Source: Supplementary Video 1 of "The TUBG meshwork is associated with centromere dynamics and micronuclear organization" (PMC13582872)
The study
The authors use live imaging, immunofluorescence and ChIP-seq in human cells to ask how TUBG, a centrosome protein that also forms fibres outside the centrosome, relates in space to centromeres and the nucleus during interphase.

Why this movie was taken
It is part of the live description of the centrosome and centromeres in interphase. The cells are human U2OS osteosarcoma cells stably expressing an shRNA that lowers endogenous TUBG, an shRNA-resistant TUBG-GFP (green) that replaces it, and mCherry-CENP-A (magenta), which marks centromeres. No drug treatment is stated. The centrosome is identified by the authors as a dense, bright TUBG mass. Single panel; confocal Z-stacks (planes 1 µm apart) shown as maximum intensity projections, so depth is collapsed. One stack per minute; about 30 frames. No clock or scale bar is seen in the two frames checked. The yellow numbers 1 and 2 were added in revision; the authors say they label individual centromeres.

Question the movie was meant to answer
How do centrosomal TUBG and the centromeres move and lie relative to each other over time in an interphase cell?

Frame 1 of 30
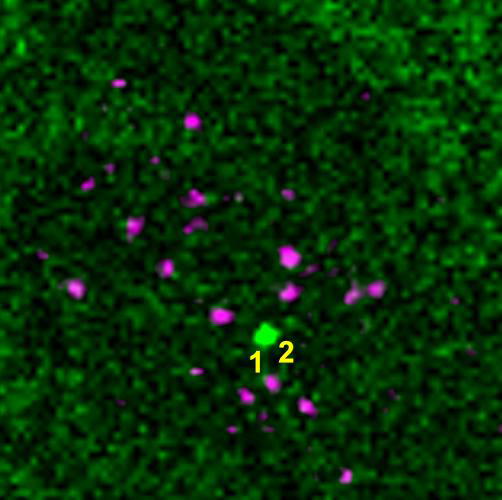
The centrosome of this interphase U2OS cell lies within the projected nuclear territory, with centromeres around it but none overlapping it. TUBG-GFP, replacing most of the endogenous protein, concentrates there as one compact, bright mass. In centrosomes generally, gamma-tubulin sits in ring complexes in the pericentriolar material and nucleates microtubules; a single mass could hold one centriole pair or two centrosomes too close to resolve. The weaker, grainy TUBG signal elsewhere, strongest toward the periphery, is probably mostly cytosolic protein, and no fibre can be traced with confidence.

CENP-A, the histone H3 variant that specifies centromeres, marks foci scattered through the nucleus rather than aligned in a plate or split into two sets, which fits interphase. There are far fewer clear foci than the 70 or so chromosomes typical of U2OS, so some centromeres probably cluster, overlap in projection or are too dim to see. The nearest foci, including those below labels 1 and 2, are separated from the centrosome by a short gap.

Interphase centromeres normally move little within chromatin, while the centrosome is cytoplasmic, often tethered to the nuclear envelope through LINC complexes. Because depth is collapsed, it may lie above, below or in a fold of the nucleus. The movie asks whether centrosome and centromeres move independently or keep a shared arrangement.

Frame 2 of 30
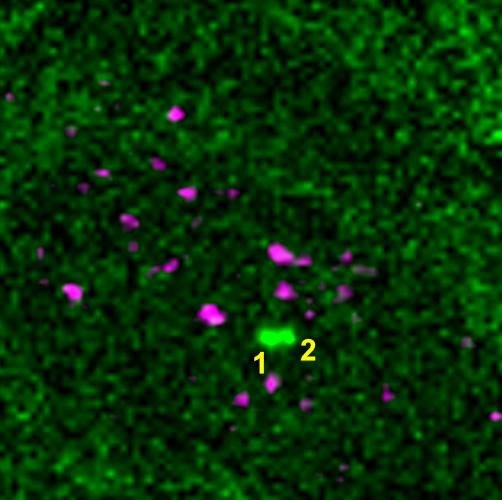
The centrosome now resolves into two TUBG bodies: the compact mass has become two touching lobes within one minute. Building a new centrosome takes hours, so both were probably present already, stacked in depth or too close to resolve. Either one body slid away from the other or the pair tilted into the imaging plane; movement during the stack could exaggerate the stretch. They could be two centrioles, each holding pericentriolar material, or two duplicated centrosomes joined by a flexible linker. Partial separation alone does not signal mitotic entry, and the CENP-A foci remain scattered.

Most centromeres above and beside the centrosome shift slightly in a shared direction, keeping their broad arrangement, as a small nuclear turn or drift would produce. The TUBG pair does not follow, and one lobe extends the opposite way, suggesting partly independent motion. Labels 1 and 2 sit beside these two lobes and seem to track them rather than the CENP-A foci below.

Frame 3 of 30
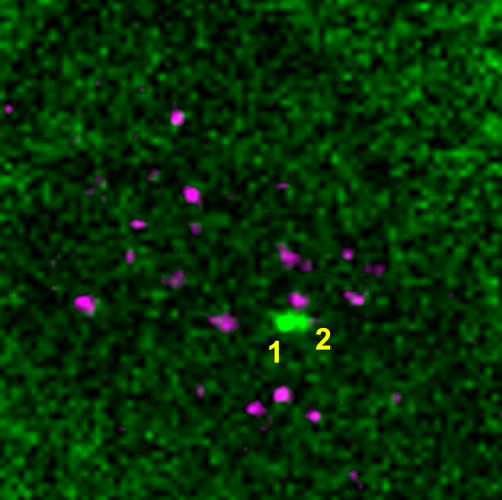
The centrosome moves across the nuclear territory against the drift of the centromeres, which strengthens the case for partly independent motion. Most CENP-A foci shift together, those near the top less than those beside and below the centrosome, as if the nucleus drifted and turned slightly. The TUBG pair shares the sideways part of this motion but moves the opposite way along the other axis, so the gap to the foci below widens and the nearest focus above now almost touches it. A small CENP-A focus also lies at the edge of lobe 2; it is probably the one seen just above that lobe a minute ago.

Microtubule forces, such as dynein pulling, could shift the centrosome over the nuclear surface, although nuclear tilt could contribute. With depth collapsed, this closeness does not show contact. The two lobes stay joined, without further separation, and both labels travel with them.

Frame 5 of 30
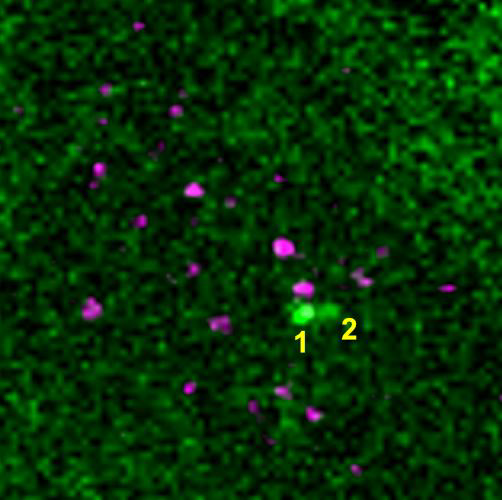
The two centrosomal TUBG bodies now separate more clearly, while a centromere comes to overlap one of them in projection. Most of the extra spacing appears within the first minute and is kept in the next, with a faint TUBG bridge or blur still between them. This sustained gap favours real separation or reorientation over distortion during a single stack. Body 2 looks dimmer than body 1, perhaps because it holds less pericentriolar material or lies between focal planes.

A CENP-A focus appears on body 1's edge nearest body 2 and remains there. It may be the small focus previously beside body 2, but one-minute sampling leaves that uncertain. An intact interphase envelope would separate chromatin from centrosome, so the overlap could mean close apposition across it or merely alignment in depth.

The pair shifts sideways past most centromeres, but also moves the same way as the nearest foci above it. Motion is therefore partly shared locally, perhaps through envelope coupling or nuclear deformation, without demonstrating attachment.

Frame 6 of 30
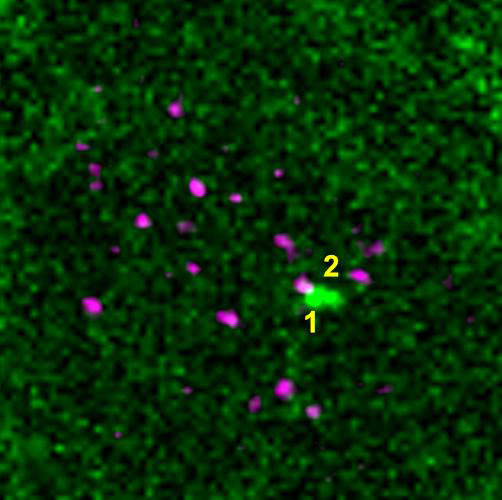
The two centrosomal TUBG bodies draw back together into one lobed mass, so their separation was brief and reversible. Body 2 again looks nearly as bright as body 1. A flexible linker holding the pair could allow this, but so could a tilt that shortens their projected spacing; either weakens any reading of the earlier gap as progressive splitting.

The centrosome also advances toward the nearest centromeres above it. Most CENP-A foci drift slightly the same way, but the TUBG pair travels clearly farther, so nuclear drift alone does not explain its step. Microtubule forces probably contribute. The large focus just above body 1 now overlaps its edge, mainly because the centrosome moved. The small focus that lay on body 1 is no longer visible there; a faint spot left just behind may be the same centromere, which would argue against firm attachment. Neighbouring centromeres thus appear to change partners in projection, without proving contact.

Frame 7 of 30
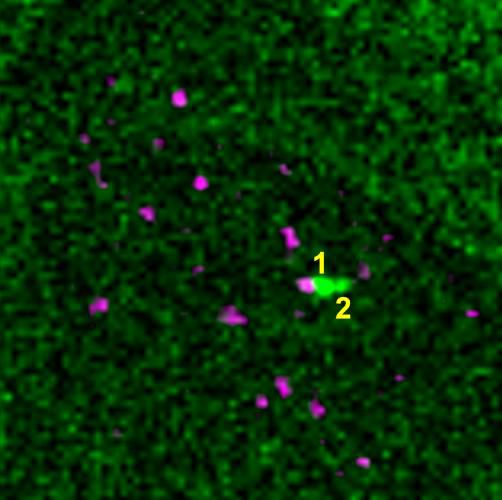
The centrosome keeps moving in the direction of its last step, while the centromere at body 1 stays almost where it was, so their relative position changes. Most CENP-A foci drift a little the same way, unevenly across the nucleus, and the TUBG pair again outpaces its nearest neighbours. The focus at body 1 hardly moves as the centrosome advances past it, so it now sits at the pair's end, roughly in line with both bodies. Rigid attachment would not readily give this rearrangement, but sliding along the nuclear envelope, nuclear turning or tilt in depth could.

A faint focus behind body 1 falls further back, supporting the idea that a former neighbour was left behind. Near body 2, the gap to another centromere narrows, though that focus dims, perhaps by changing depth. The two TUBG bodies remain joined, with body 2 somewhat smaller and a shallow waist between them; this small change does not show renewed separation.

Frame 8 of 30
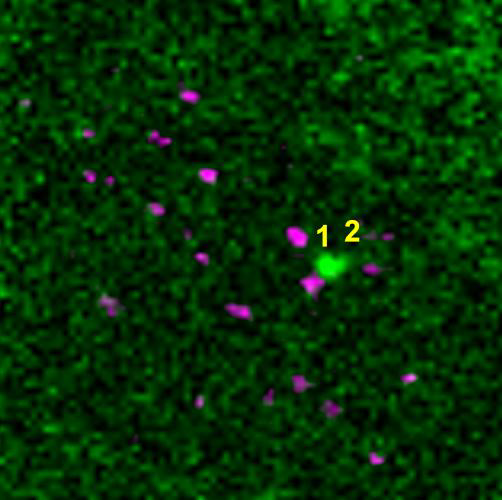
The centrosome takes another large step in the same direction and leaves its centromere neighbour trailing. The CENP-A focus that sat in line with the pair moves only sideways, much as nearby foci do, so it now lies behind body 1, touching it at one corner with little overlap. This centromere evidently follows the nucleus more than the centrosome, which weakens the idea of firm attachment. The step closes part of the gap to the large focus ahead, while the centromere beyond body 2 stays close but separate.

Most centromeres drift sideways together, though those farthest below shift more, fitting nuclear drift with some turning or deformation. The TUBG pair shares some of that sideways drift, but its main advance is additional, probably from microtubule pulling or pushing over the nuclear surface.

The two TUBG bodies now nearly merge, body 2 showing as a dimmer shoulder. Their linker may have shortened, or the pair may have tilted in depth; loss of a body is unlikely within a minute.

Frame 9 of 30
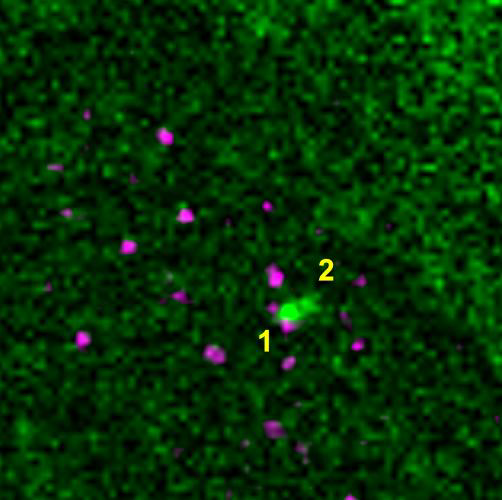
The nucleus and centrosome shift together this time: nearly all bright CENP-A foci move by a similar, large amount in one direction while keeping their spacing. The TUBG pair makes the same move and slightly overshoots it, reversing its earlier advance across the field. Such uniform motion could be nuclear or whole-cell translation, or stage drift, so it does not demonstrate coupling.

Relative to the centromeres, the centrosome moves only a short way, mainly sideways. Body 1 thereby comes to overlap the centromere that had been trailing at its corner, while the large focus above keeps its place among its neighbours. A small CENP-A focus now abuts body 1's other side, probably a dim centromere brought nearer focus, as several foci elsewhere also brighten or fade.

Body 2 re-emerges as a dimmer, elongated lobe still joined to body 1, confirming that it had not been lost. Linker stretching or renewed tilt of the pair could explain this.

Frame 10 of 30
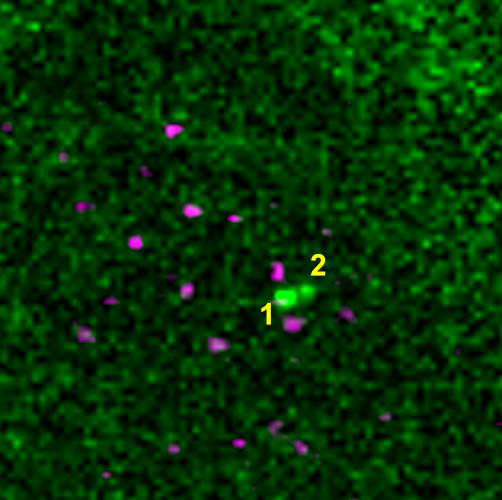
The centrosome resumes its own movement, leaving one centromere and sliding toward others. Most CENP-A foci move modestly in a shared direction, more above the centrosome than far below it, as if the nucleus drifted and turned or deformed slightly. The TUBG pair moves more than three times as far along one axis and slightly against the centromeres' sideways drift. Body 1 therefore uncovers the centromere it overlapped a minute ago, opening a clear gap, and closes on the large focus above. This again argues against firm attachment and fits microtubule forces shifting the centrosome along the nuclear envelope.

A pale overlap now lies on body 1's lower edge. It is probably the small centromere that had abutted its side, since that focus would land there by moving with the nucleus.

Body 2 becomes rounder and better defined, but its spacing from body 1 hardly changes, so the pair has not separated further. Several other foci brighten or fade, probably by changing depth.

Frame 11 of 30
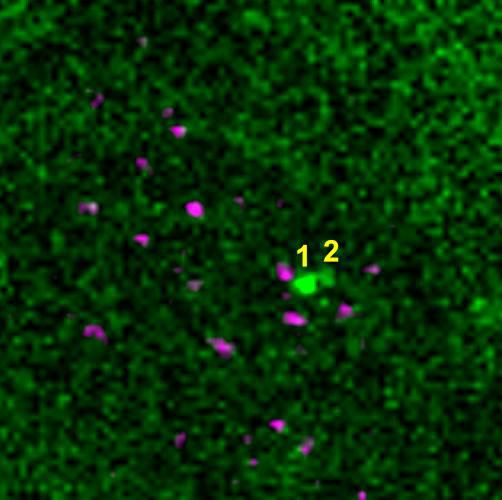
The centrosome makes another large step past the chromatin, and this time the two TUBG bodies move as a unit. Both shift sideways and toward the large centromere ahead by about the same amount, and their spacing hardly changes, so they are probably still linked. Most CENP-A foci drift sideways the same way, but only about a quarter to a half as far. Nuclear drift therefore explains only part of the step, with microtubule forces probably adding the rest.

Body 1 ends up beside the large centromere, touching its corner rather than passing under it. The small centromere that overlapped body 1's lower edge is probably the faint focus now left just behind it, having moved about as far as other nuclear foci. This is another brief overlap that ends when the centrosome moves on.

Body 2 dims without moving away from body 1, most likely by changing depth. Beyond it, a faint centromere brightens, probably for the same reason.

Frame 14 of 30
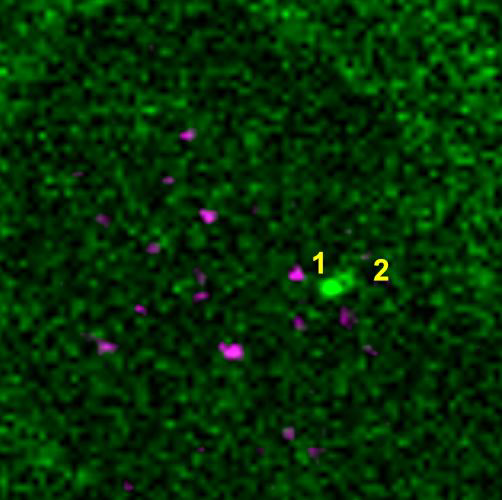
The centrosome outruns the chromatin again, pulling clear of the large centromere it had just reached. Most trackable CENP-A foci, including that one, drift modestly in a shared direction, while both TUBG bodies travel about twice as far. A clear gap opens behind body 1, and the pair comes to lie above another centromere, still separated from it. The motion is stepwise: an advance, a near pause while the gap narrows, then a larger advance. Intermittent microtubule pulling or pushing along the nuclear envelope could produce this, although nuclear tilt may contribute.

The bodies keep almost the same spacing, so they are probably still linked; body 2 brightens and then dims, most likely through changing depth or orientation. Some centromeres fade while others stay bright, which points to changing depth, but the CENP-A foci as a set have also been dimming and thinning out since the start, so bleaching probably contributes.

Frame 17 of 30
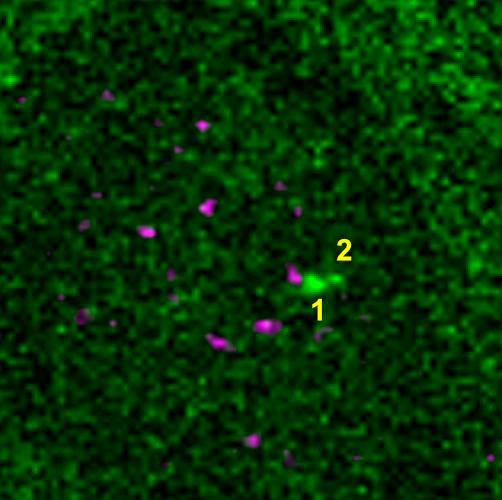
The nucleus appears to turn while the centrosome comes back beside the large centromere it had left. Over three minutes, CENP-A foci at the top and bottom of the nucleus move in opposite directions, and those on either flank move oppositely too. This pattern fits a clockwise rotation (in this view) of roughly ten degrees, with some drift; interphase nuclei in other cells can be turned by dynein and microtubules.

The TUBG pair does not simply ride this rotation. Its gap to the large centromere narrows early, then closes in the last minute, when the whole field shifts back and the pair moves farther than most foci. Body 1 now touches that centromere in projection, so a neighbour can be lost and regained, more like sliding past than stable attachment.

The bodies stay joined, with a clearer waist and little extra spacing. Their axis turns the same way as the nucleus, suggesting partial coupling or tilt.

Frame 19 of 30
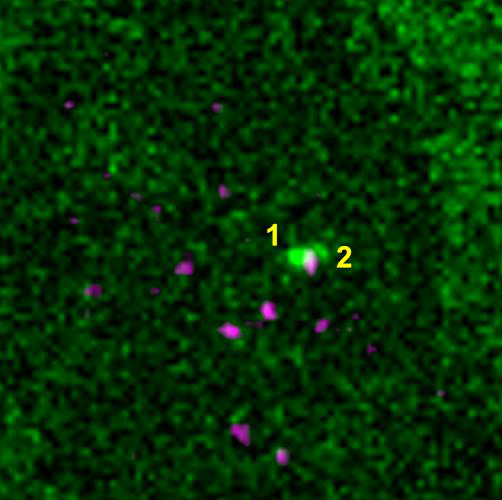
The centrosome and its neighbouring centromere slide past each other in opposite directions, so the centromere ends up between the two TUBG bodies. In the first minute the centrosome and nucleus move roughly the same way, with the centrosome going farther, and the centromere comes to overlap body 1's outer edge. In the next minute the TUBG pair reverses sideways while this centromere moves the other way, about as far as several other nearby and upper CENP-A foci. It therefore follows the nucleus, and its crossing reflects both nuclear motion and a centrosome step.

Foci near the top and bottom again move oppositely sideways, suggesting that the nuclear turn continues. Repeated approach and crossing suggests that the centrosome works over the same patch of nuclear surface, probably under microtubule forces, without holding one centromere. The strong overlap still cannot show contact.

Body 2 briefly becomes round and nearly as bright as body 1, then dims, with similar spacing throughout, favouring changing depth over splitting.

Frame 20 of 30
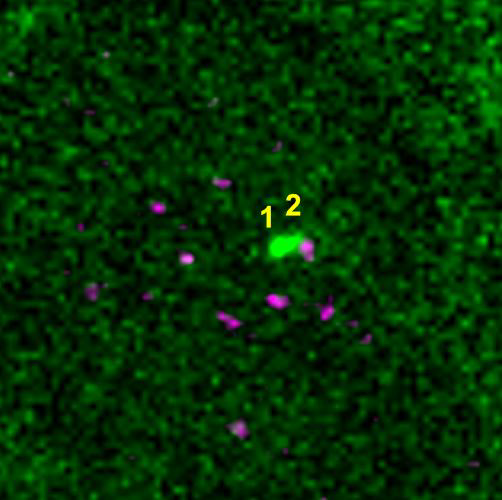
The centrosome slides off the centromere it overlapped, which now sits at body 2's outer edge instead of between the two TUBG bodies. Both the TUBG pair and this centromere share a drift seen in most nearby CENP-A foci, but the pair also moves sideways while the centromere hardly does. The relative sideways motion continues the direction of the last interval, so this centromere has passed from body 1's side to body 2's in about two minutes. Such a complete crossing is hard to reconcile with firm attachment, and fits a centrosome moved along the nuclear envelope, probably by microtubule forces.

Body 2 moves farther than body 1, so the pair closes into one elongated mass, and body 2 brightens. A shortening linker or a tilt into a shared focal depth could explain both changes. The neighbouring centromere now shows a fainter tail, perhaps a second focus overlapping it.

The nucleus meanwhile seems to swing back: foci on the centrosome's side rise while those on the far flank stay put or sink slightly, a turn of about four degrees opposite to that of the previous minutes.

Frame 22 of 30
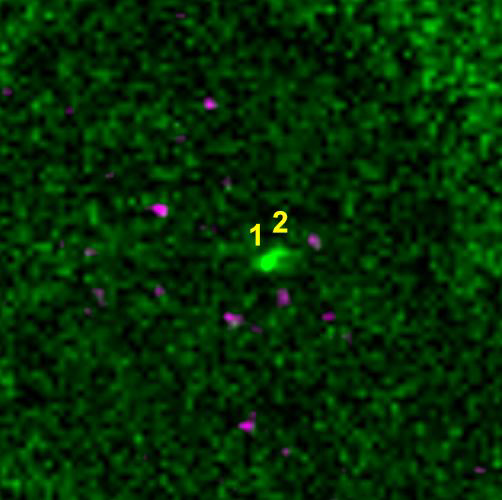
The centrosome again slides off a centromere, and this time it leaves a clear gap. In the first minute the TUBG pair steps down past nearly stationary nearby CENP-A foci, and body 2, stretched out from body 1, comes to overlap the centromere at its edge. In the next minute the pair moves sideways while that centromere moves the opposite way, much as several other nearby and upper foci do. The overlap therefore lasts no more than a couple of minutes, and the centromere seems to follow the chromatin. Opposed motion cannot be explained by uniform drift of the cell or stage; microtubule forces on the centrosome, nuclear turning or both probably contribute.

The centrosome also nears the centromere below it, without overlap. Body 2 ends as a faint, blurred extension of body 1, probably because of changing depth or motion during the stack rather than TUBG loss. A bright focus further to the side disappears in the second minute, most likely by changing depth.

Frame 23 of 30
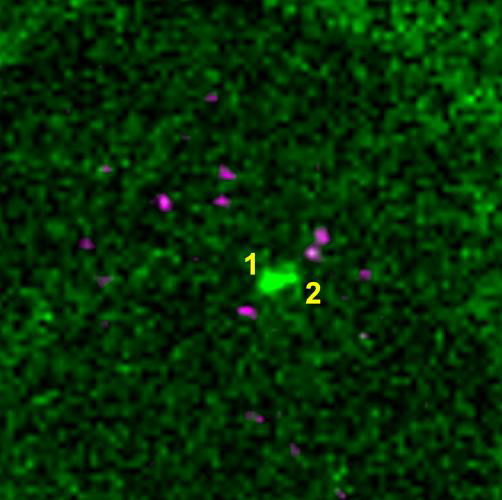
The centrosome moves against the nucleus again, stepping down while most trackable CENP-A foci drift up. The lower centromeres also shift sideways more than the upper ones, but any net turn of the nucleus is too small to be sure of in this minute, so local deformation is as likely. Opposed motion rules out uniform stage drift as the whole explanation; microtubule forces on the centrosome remain a likely contributor.

The TUBG pair closes much of its gap to the bright centromere below body 1 without touching it. The centromere that lay directly below the pair can no longer be identified. No CENP-A signal shows under the TUBG mass, so it more likely left focus or faded than became covered, and its disappearance does not show contact.

Near body 2, two adjacent CENP-A foci now appear where one was clear. A neighbour changing depth could explain this, in line with the faint tail seen earlier; resolved sister centromeres are possible but untested. Body 2 brightens and broadens the joined mass, supporting changing depth or blur, rather than TUBG loss, as the reason it had faded.

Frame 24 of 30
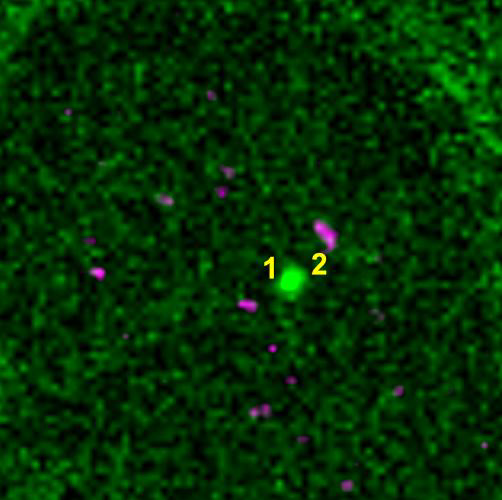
The centrosome folds its two TUBG bodies into one round, bright mass, much as it looked in the first frame, while shifting sideways relative to its nearest centromere. The pair most likely tilted so that one body lies above the other, although a shortened linker would look similar; loss of a body within a minute is unlikely.

The centromere below body 1 moves up with the nucleus but does not follow the sideways step, so their gap widens. Lower CENP-A foci move up and sideways, whereas those at the top barely move, which fits drift or deformation with at most a slight turn, about a degree, opposite to the clockwise turn seen earlier.

The two centromeres near body 2 now form one elongated signal whose axis has turned more than the nucleus appears to. Local chromatin movement, changing depth or motion during the stack could explain this; it does not establish fusion or sister pairing. Several foci appear below the centrosome, probably by changing depth.

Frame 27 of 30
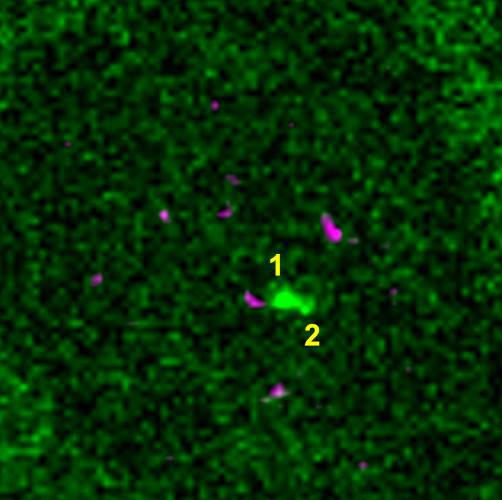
The centrosome unfolds into two joined TUBG bodies again within the first minute, so the round mass was not a lost body; a tilt or a shortened linker had probably hidden one. Their spacing then stays nearly constant while their axis steepens and swings back, as expected for a linked pair reorienting rather than splitting.

Over the next two minutes the pair steps down, first past nearly stationary neighbouring CENP-A foci, then partly alongside foci on the nucleus's left and upper side. Its gap to the large focus above widens, while body 1 closes on the centromere beside it until they nearly touch. That centromere shifts only a little, so the centrosome does most of the approaching, probably under microtubule forces.

Across the interval, foci on the right rise, those on the left sink and those below move right, fitting an anticlockwise nuclear turn of about three to four degrees, opposite in sense to the larger turn seen earlier.

The elongated focus above shows two lobes again, then closes up, favouring two close centromere signals over fusion.

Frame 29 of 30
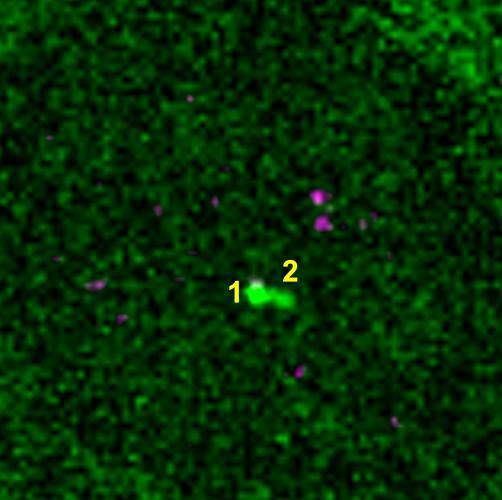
The centrosome slides onto the centromere beside it, and the nucleus turns underneath. In the first minute the TUBG pair makes only a small step, and the gap at body 1 stays open. In the second, both bodies move a long way sideways toward this centromere while most trackable CENP-A foci mainly rise, so a focus, probably the same centromere, now overlaps body 1's upper edge. Movement in such different directions rules out uniform drift. Microtubule forces on the centrosome remain likely, and the overlap still cannot show contact.

Nuclear turning continues in the same sense, now with upward drift: right-hand foci rise most, top foci move left and lower foci right.

The two TUBG bodies show a sharper waist, then a broader bridge, with only slightly more spacing, so they are probably still linked. The elongated focus above resolves into two similarly bright, clearly separate foci. This strengthens the case against fusion; local chromatin movement or nuclear tilt could have spread them, and sister identity remains untested.

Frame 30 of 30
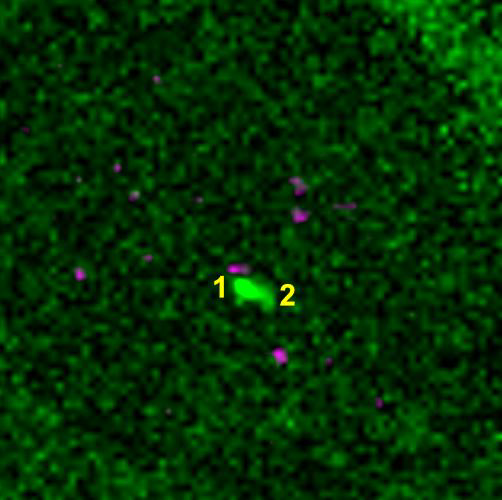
The centrosome and nucleus mostly travel together in this last minute, but the centrosome lags and uncovers the centromere that overlapped body 1. CENP-A foci move left and up; the TUBG pair takes a shorter step left and rises little. The uncovered centromere moves much as the other foci do, leaving a narrow gap above body 1, so the overlap was brief and the centromere again followed the chromatin. The shared movement could be cell or stage drift. Top foci move farther left and right-hand foci rise more, so slight nuclear turning probably continues in the same sense.

Body 2 fades into a tail on body 1 and their shared axis steepens, more like tilt or changing depth than splitting.

Over the whole movie, the centrosome passes a changing set of centromeres, with partly shared motion but no lasting partner. It overlaps a CENP-A focus in 11 of 30 frames, more often than the same shape placed elsewhere around the nucleus typically would, yet its usual distance to the nearest focus is not clearly shorter. This fits loose coupling through the nuclear envelope and microtubules, which the movie cannot test, and the scattered foci give no sign of mitotic entry.

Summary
In this interphase cell, the centrosome stays within the projected nuclear territory for all 29 minutes, shifting among centromeres that mostly move with the chromatin. It starts as one TUBG mass and resolves into two joined bodies by 1 min, which spread most at 3–4 min and close again by 5 min. From 5 to 13 min the pair advances in steps, often outrunning nearby CENP-A foci, apart from a largely shared shift at 8 min. From 13 to 18 min the foci move as if the nucleus turns clockwise by about 10–12 degrees; by 19 min the turn has reversed, and it goes slowly the other way, fastest at 26–28 min. The pair regains a centromere it had left (16 min), crosses it (18–19 min) and then slides clear of a neighbouring centromere (21 min). It folds into one round mass at 23 min, unfolds by 24 min, and covers then uncovers another centromere (28–29 min). Microtubule forces and loose coupling through the nuclear envelope probably drive this, but neither is labelled. Scattered foci give no sign of mitotic entry.

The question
Partly answered. The centrosome's neighbours change and overlaps usually last only minutes. It overlaps a focus in 11 of 30 frames, against about 4 when the same shape is placed elsewhere around the nucleus, but its usual distance to the nearest focus is not clearly shorter than chance. This is one cell, so the excess is tentative. Motion is partly shared (frames 9 and 30) and partly independent: centrosome and centromeres move in opposed or different directions in frames 3, 19, 22, 23 and 29, which uniform drift cannot explain. Frames 19–20 best show a centromere passing from body 1 to body 2, and frames 29–30 show a brief overlap ending. Projection hides depth, so contact, attachment and true distance remain unknown. One-minute sampling makes some identities uncertain, and clear foci fall from nearly 30 to about 10, through bleaching, depth or both. Labels 1 and 2 stay beside the TUBG bodies throughout, although the authors say they mark centromeres.

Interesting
First, the nucleus appears to turn one way from about 13 min, then back from about 19 min: foci on opposite sides move oppositely. Microtubule motors could turn it while shifting the centrosome. I am fairly confident of the turning and its reversal, not their cause. A nuclear envelope marker with 3D tracking, with and without dynein or LINC disruption, would test it.

Second, the two TUBG bodies spread and close repeatedly without splitting, and body 2 often fades and recovers. They could be linked centrosomes or two centrioles, tilting in depth; in U2OS and other cells, centriole pairs can split and rejoin repeatedly in interphase (PMC5918241). Pairing is likely, identity uncertain. Centrin and rootletin markers, faster full-depth stacks and linker depletion would separate stretching from tilt.

Third, two CENP-A foci above the centrosome merge and resolve between 22 and 28 min, ending clearly apart. They may be neighbouring centromeres moved by local chromatin motion or nuclear tilt; sister centromeres are possible but speculative. I am moderately sure there are two. Chromosome-specific labelling with a replication marker would test this.

